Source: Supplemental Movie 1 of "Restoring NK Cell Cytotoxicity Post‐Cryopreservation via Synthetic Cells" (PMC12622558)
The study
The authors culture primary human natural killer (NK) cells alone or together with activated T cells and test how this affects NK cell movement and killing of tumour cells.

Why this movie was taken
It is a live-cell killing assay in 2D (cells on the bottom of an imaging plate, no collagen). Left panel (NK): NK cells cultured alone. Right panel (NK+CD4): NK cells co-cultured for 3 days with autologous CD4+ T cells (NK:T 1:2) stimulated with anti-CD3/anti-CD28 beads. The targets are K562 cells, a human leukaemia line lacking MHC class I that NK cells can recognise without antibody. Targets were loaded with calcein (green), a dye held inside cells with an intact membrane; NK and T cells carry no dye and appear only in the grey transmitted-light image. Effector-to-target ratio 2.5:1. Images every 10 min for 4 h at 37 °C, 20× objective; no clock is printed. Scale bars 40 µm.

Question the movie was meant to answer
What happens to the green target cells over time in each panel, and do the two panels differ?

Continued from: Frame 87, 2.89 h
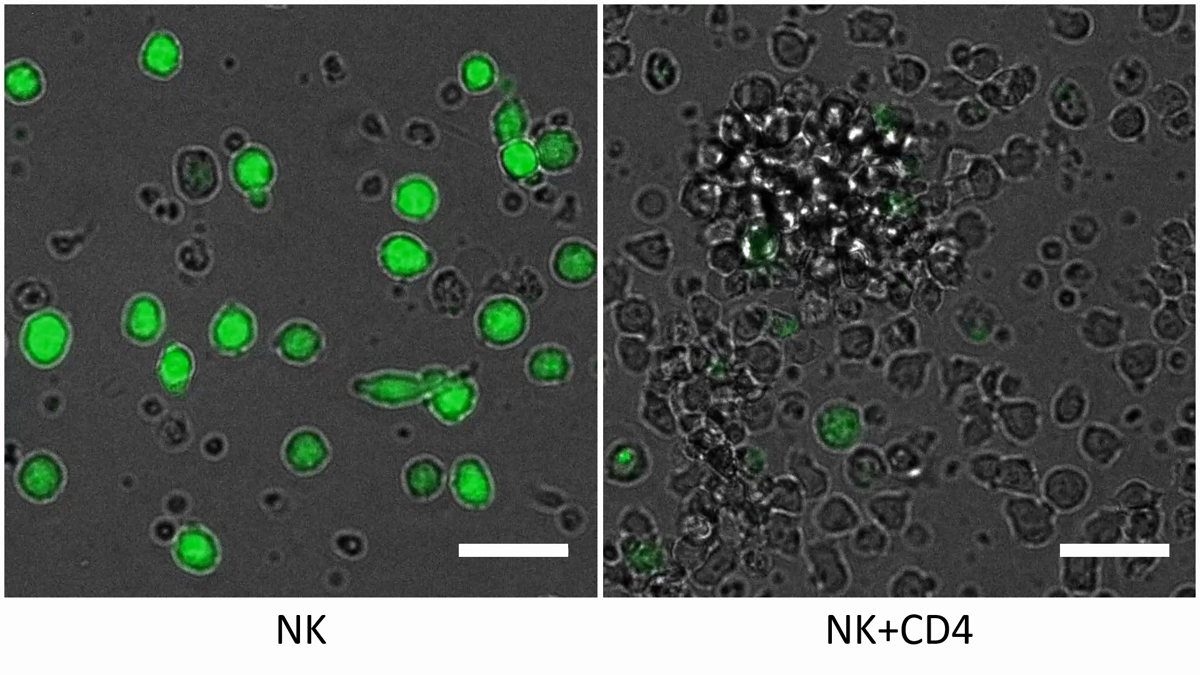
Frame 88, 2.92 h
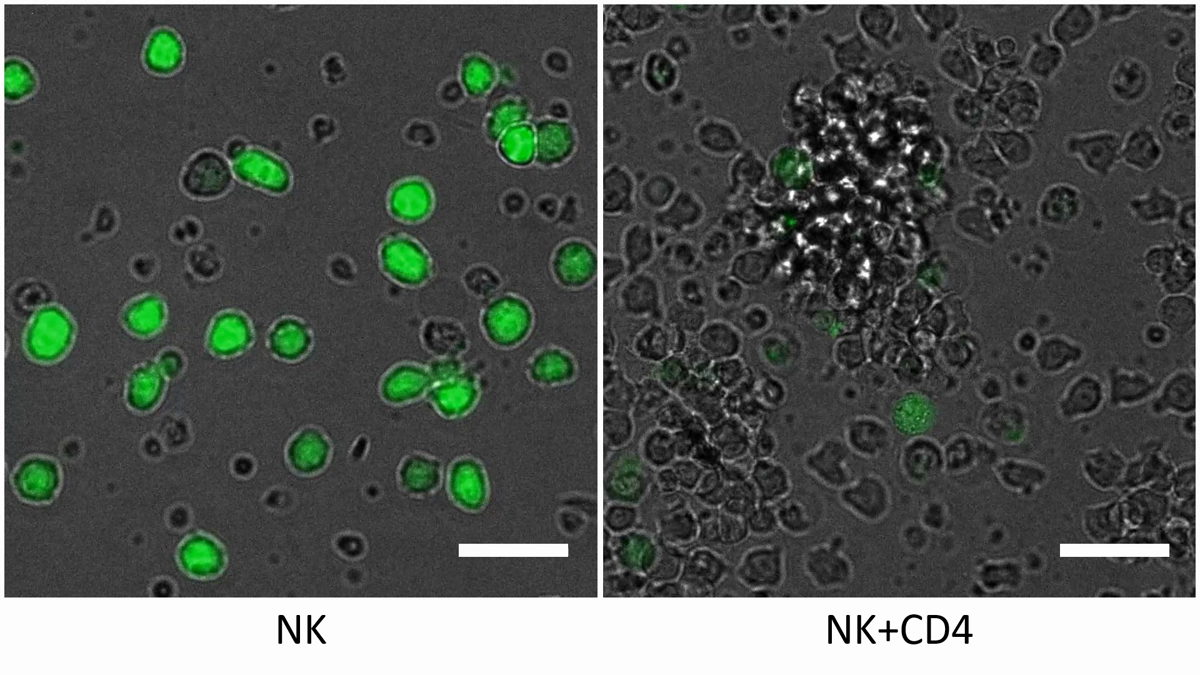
The targets beside NK cells cultured alone keep reshaping without abrupt dye loss: every calcein-holding K562 cell can be matched, so lysis stays rare. The small dyed bulge on the upper target has gone and that cell is now oblong, still bright and touching an undyed body and the nearby ghost, the target that slowly drained. The bulge was probably a bleb that was retracted or shed. Another target now has a dimmer dyed lobe, while the long, tapered target has shortened. These changes fit active cortical contractility inside a membrane that still holds dye, but they do not show that the cells will live, because K562 cells dying by NK-driven apoptosis can keep calcein in their fragments (PMC4619620). One ghost drifts against the tapered pair without dye loss.

In the co-culture, lymphocytes tighten the upper ball further, mainly by pulling in its near side, probably through adhesion and contraction. The dyed patch at its edge changes position, as internal rearrangement would cause. The lower band spreads again into a sheet of distinct cells. The speckled cell moves away from it with similar dye, so no new kill is clear. Its grainy calcein still leaves its viability uncertain.

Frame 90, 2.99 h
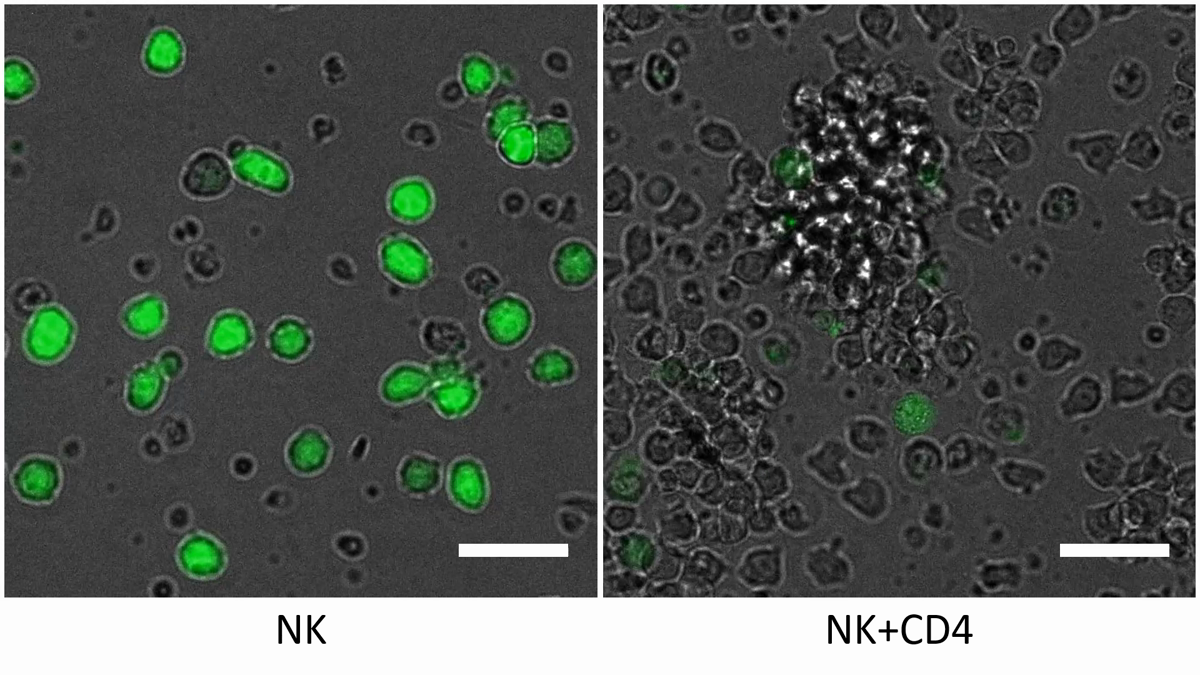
Neither population visibly changes here. Every calcein-holding K562 cell beside NK cells cultured alone keeps its place, shape and dye, including the oblong target against the ghost and the one with the dimmer lobe. In the co-culture, the lymphocyte ball, the looser sheet and the grainy, dyed cell below them are equally unchanged.

This should not be read as a pause in crawling or killing: the interval is shorter than the 10 min between acquisitions, and even the motile lymphocytes match cell for cell, so this is probably the same recorded image held on screen. It therefore adds no evidence about whether the oblong target's contact is lytic or whether the grainy cell is alive. The contrast between the panels stands as before, with most targets intact beside NK cells alone and mainly patchy residual calcein in the co-culture.

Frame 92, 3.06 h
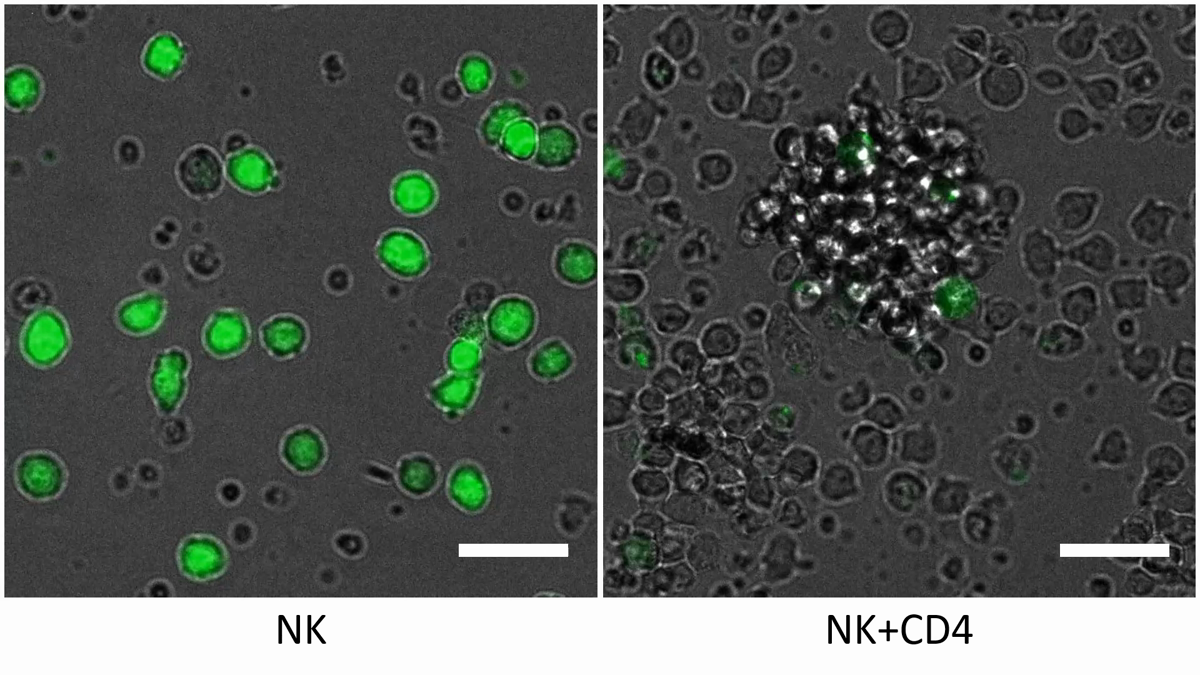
The co-culture lymphocytes have rounded their upper mass into a nearly closed ball, drawing in or shedding the loose skirt of cells beneath it, as expected if cell-cell adhesion and cortical contraction minimise its exposed edge. The grainy, dyed cell has left its place below the ball, and a similar-sized, moderately dyed cell now sits on the ball's lower margin. Lymphocytes probably pulled it there, but it could be another cell uncovered as the ball turned, with the grainy one having lost its dye. A large, granular, nearly undyed body nearby would fit that alternative, so I would not count a kill. Other residual calcein remains patchy.

Beside NK cells cultured alone, every dye-holding target can again be matched. The oblong target rounds up while still touching the ghost and a small undyed body, so that contact has not proved lytic so far. The lobed target elongates, and the tapered pair swings into line beside a ghost, all without membrane failure.

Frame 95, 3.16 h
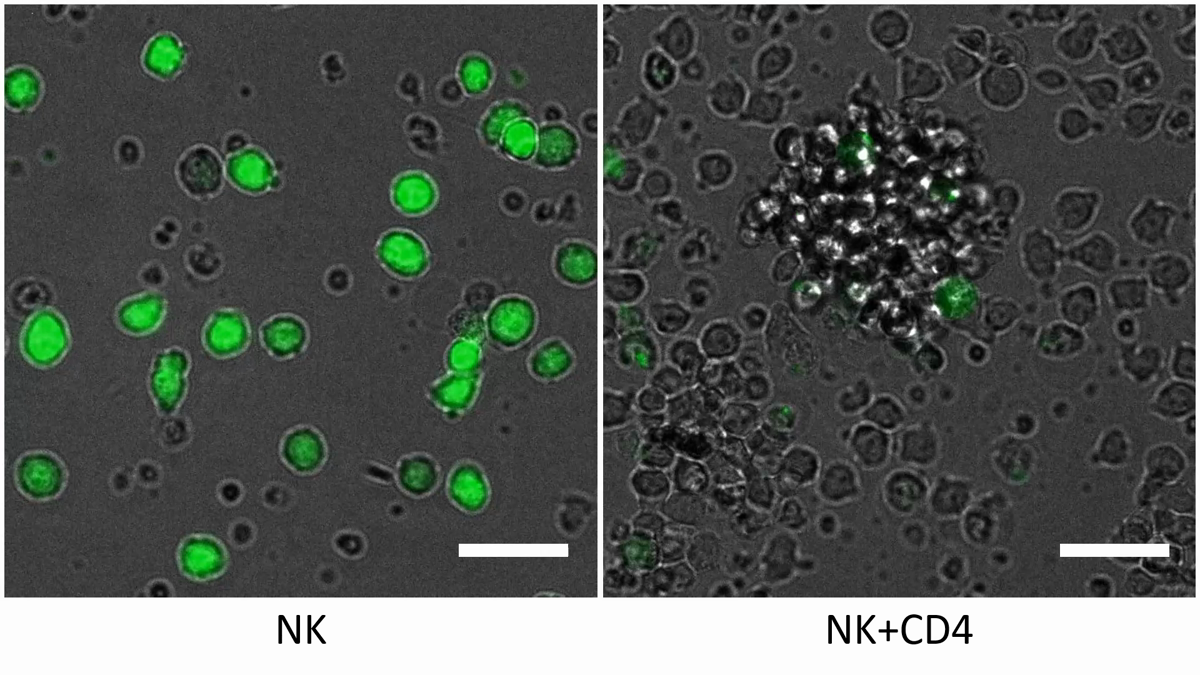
Neither population visibly changes: each calcein-holding K562 cell beside NK cells cultured alone keeps its shape, neighbours and dye, and in the co-culture the lymphocyte ball, the crowded sheet and the dyed cell on the ball's lower margin all match exactly. Crawling lymphocytes would be expected to shift at least slightly in six minutes, so this is probably one acquisition held on screen, not a halt in motility or killing.

The open questions therefore stay open. The once-oblong target is still bright against the ghost and the small undyed body, but this adds no contact time without lysis. The dyed cell on the ball is grainy and only moderately bright, so it could be a surviving target or a damaged one still losing dye.

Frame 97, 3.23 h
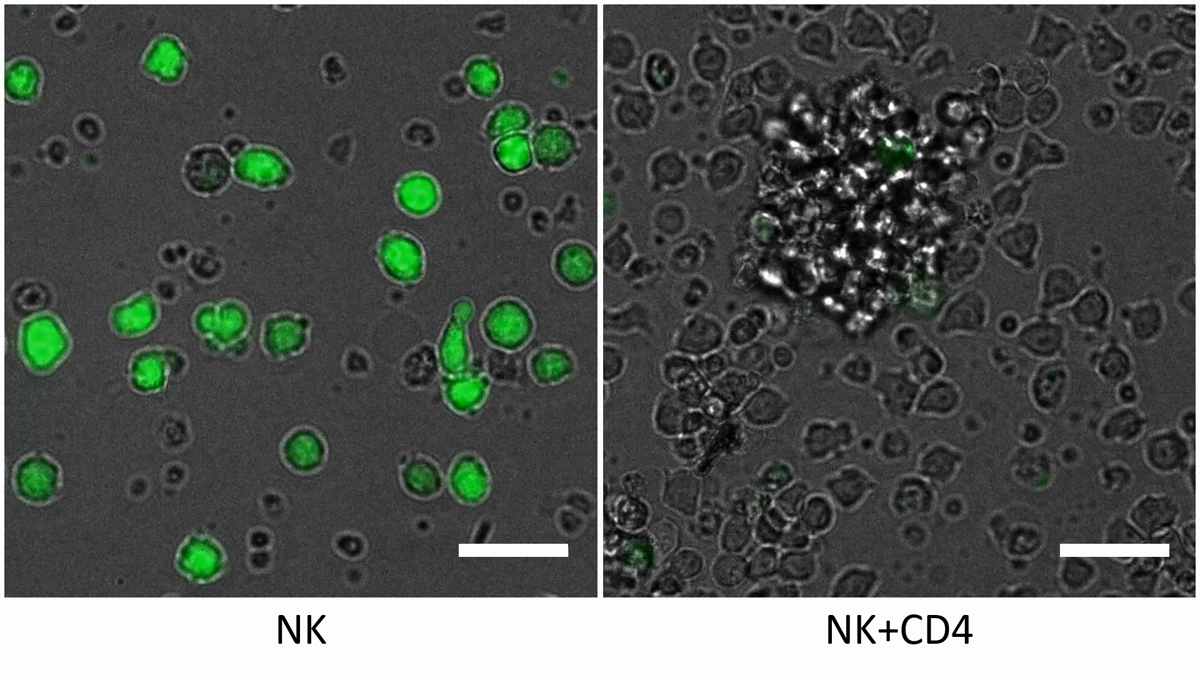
A K562 target beside NK cells cultured alone has begun to bleb, breaking from a smooth, round outline into several lobes that still hold calcein. Blebbing needs cortical contraction to push membrane away from the cytoskeleton, and granzyme- or caspase-driven apoptosis can cause it before the membrane fails. No attached NK cell is clear. Some earlier bulges here reversed, although the upper target that blebbed also shrank and did not recover its size, so this is a possible early death, not a proven kill. Every other dye-holding target can be matched. In the tapered pair, one cell stretches into a narrow neck with a dyed knob, and the earlier lobed target rounds up beside an undyed body, both without gross leakage.

In the co-culture, the ball's lower-margin target turns dim and diffuse. Perforin-mediated leakage would fit, but lymphocytes probably also lifted it out of focus, since the ball itself has blurred and thickened. Beneath it, lymphocytes disperse, splitting the crowded sheet into smaller groups, so adhesion there is again transient.

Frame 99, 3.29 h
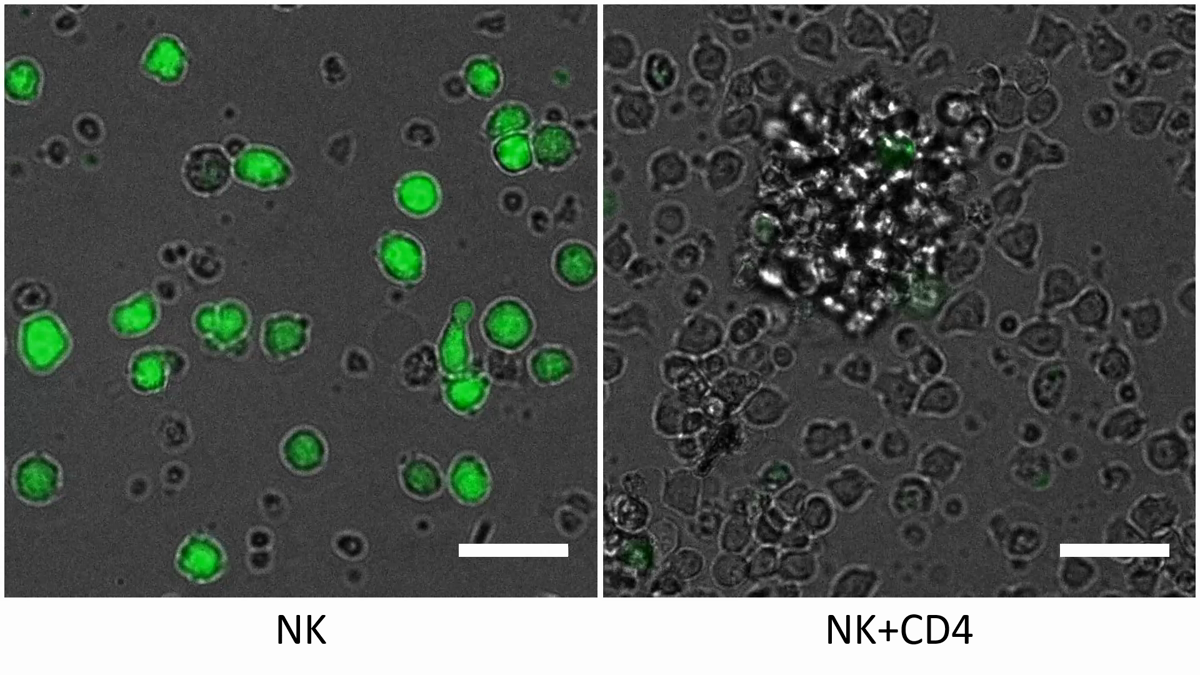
Neither population visibly changes. Beside NK cells cultured alone, the blebbing K562 target keeps the same lobes and calcein, the narrow-necked cell keeps its dyed knob, and the target pressed against an undyed body stays bright. In the co-culture, the lymphocyte ball, the dispersed cells beneath it and the diffuse dye at its lower margin all match exactly.

The interval is only about four minutes, and blebs normally grow and retract within a minute or two, so their identical outlines probably mean one acquisition held on screen, not a stalled cell. Whether the blebbing target is dying or will recover therefore stays open, as does whether the target on the ball has leaked its dye or was lifted out of focus. The difference between the panels is unchanged: most targets beside NK cells alone retain calcein, while only faint or patchy dye remains in the co-culture.

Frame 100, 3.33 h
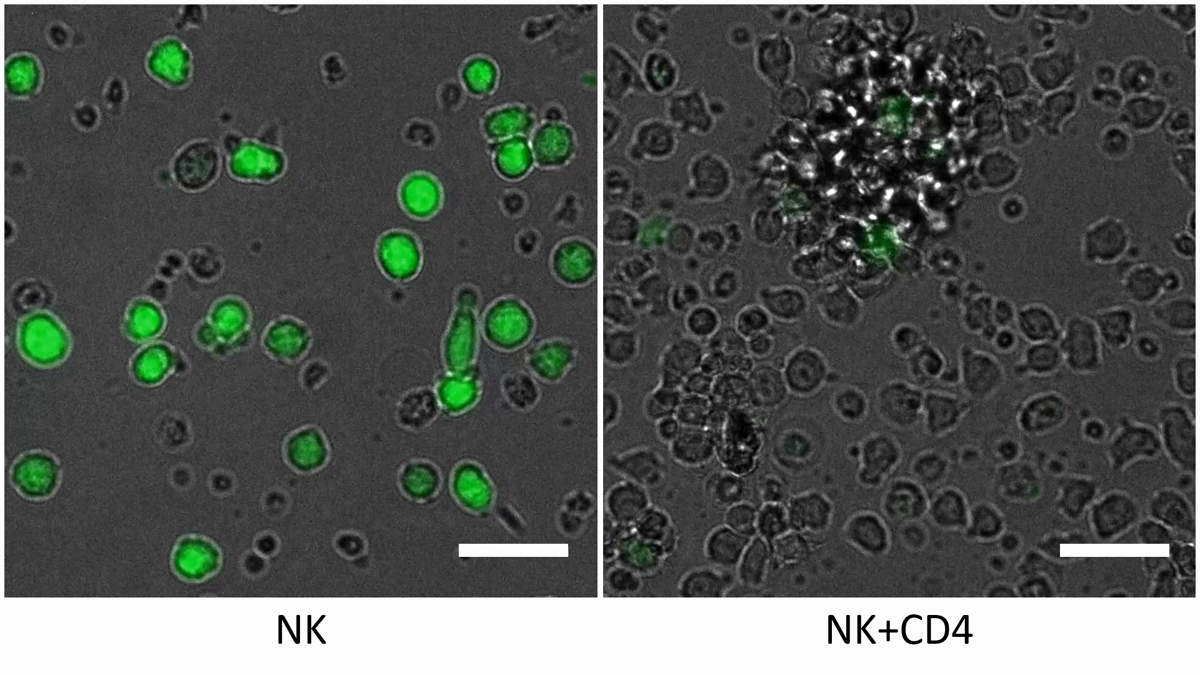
The lymphocyte ball in the co-culture is moving and rearranging again. It shifts upward relative to the scattered cells, while its dyed bodies draw closer together, probably through continued adhesion and contraction. The dye at its lower margin is brighter and better defined. A cell cannot regain leaked calcein, so if this is the same target, last interval's dimming was mostly loss of focus; its grainy dye still leaves viability uncertain. Below, lymphocytes pack into a tighter group beside a dark body. A diffuse dyed body near the field's side probably drifted in from the edge, so I would not count it as a new kill or a surviving target.

Beside NK cells cultured alone, every calcein-holding target can be matched. The blebbing cell has gathered much of its dye into one round body with smaller, dimmer lobes, consistent with partial retraction or early fragmentation. The necked target straightens into a dimmer column, probably thinning as it stretches, without gross leakage.

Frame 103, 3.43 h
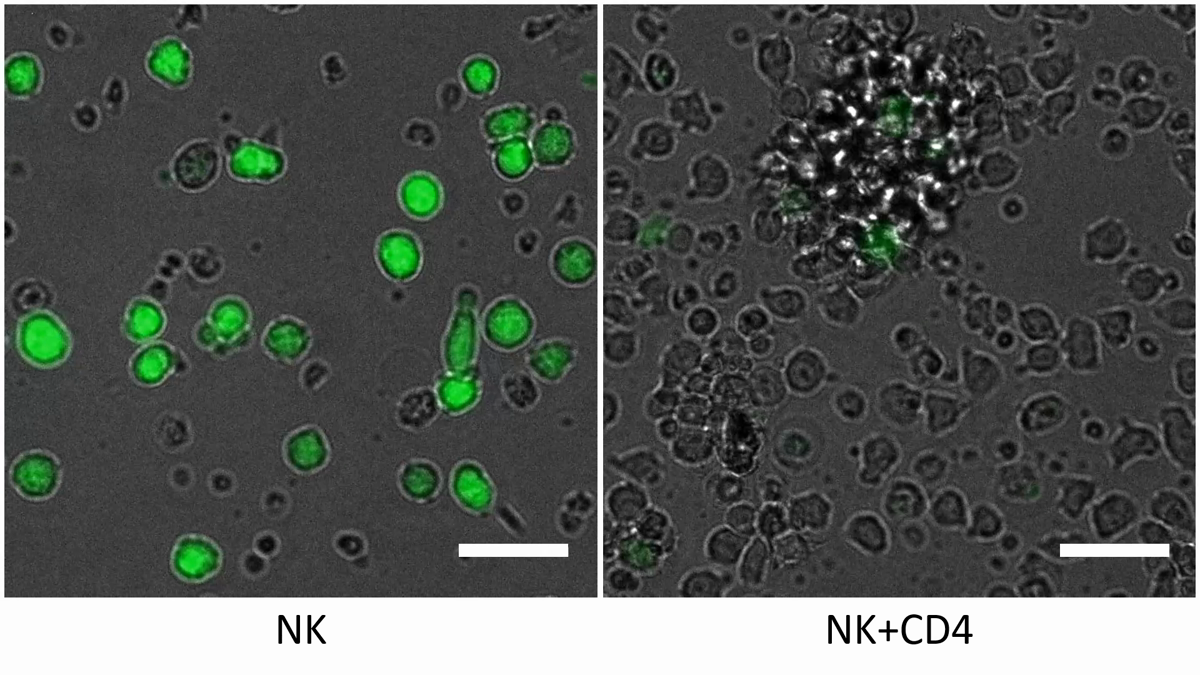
Neither population visibly changes. Beside NK cells cultured alone, the blebbing K562 target keeps its round, dye-filled body and dimmer lobes, the stretched target keeps its thin column against its bright neighbour, and every other calcein-holding cell matches. In the co-culture, the lymphocyte ball, the tight group beside the dark body and the grainy dye at the ball's lower margin are all the same.

Crawling lymphocytes and active blebs should shift at least slightly in six minutes, so this is probably one acquisition held on screen, not a halt in motility or killing. It therefore cannot show whether the blebbing cell is retracting its lobes or fragmenting, or whether the dyed cell on the ball is alive. The panels still differ as before, with most targets intact beside NK cells alone and only faint or patchy calcein left in the co-culture.

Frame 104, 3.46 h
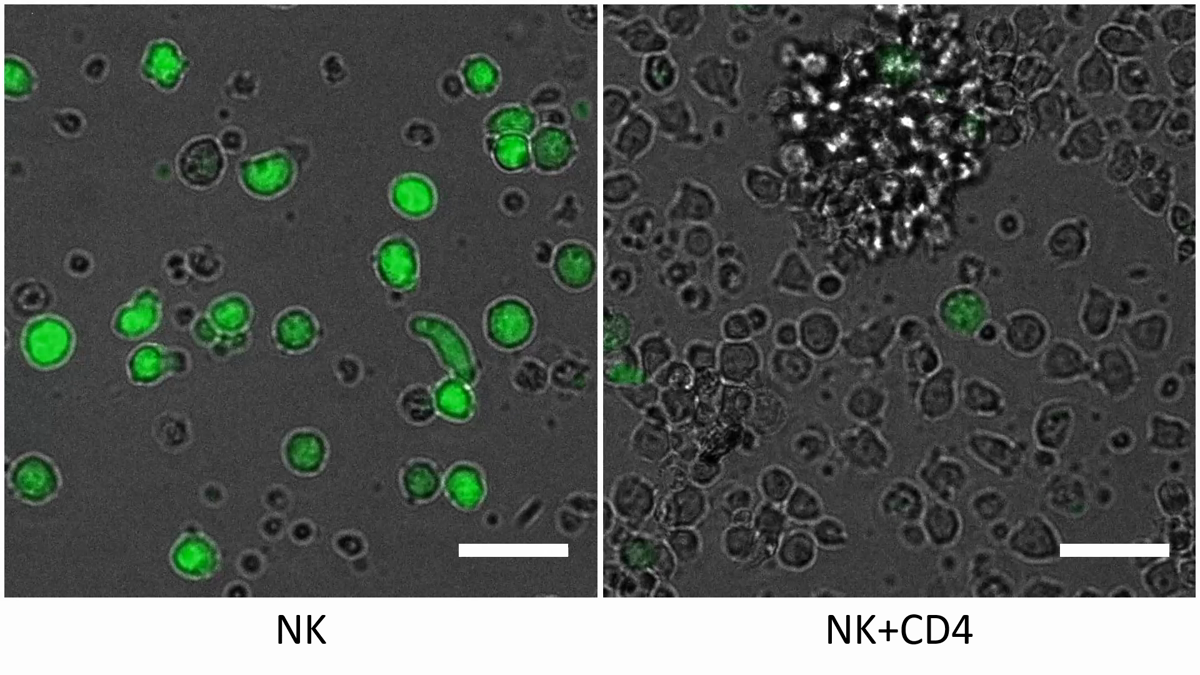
Natural killer cells cultured alone have probably made another kill, although lysis there remains rare. A moderately dyed, irregular K562 target near a ghost lost its calcein, and two granular, undyed bodies now sit close by, presumably the old ghost and the new corpse. Abrupt membrane failure after perforin attack would fit, but no attached NK cell is clear, so spontaneous death is possible. The blebbing target keeps its calcein while its dim lobes become more distinct, which favours continuing apoptotic-type blebbing over recovery. The stretched target loosens into a curved, dye-filled cell, and another target bulges on one side, both without leaking.

In the co-culture, the dyed target has left the ball's lower margin, and a round, moderately dyed cell now lies free below it. If this is the same cell, adhesion released it with its membrane holding dye, so contact did not ensure lysis; another arrival cannot be excluded. Small dyed bodies at the field's side probably drifted in.

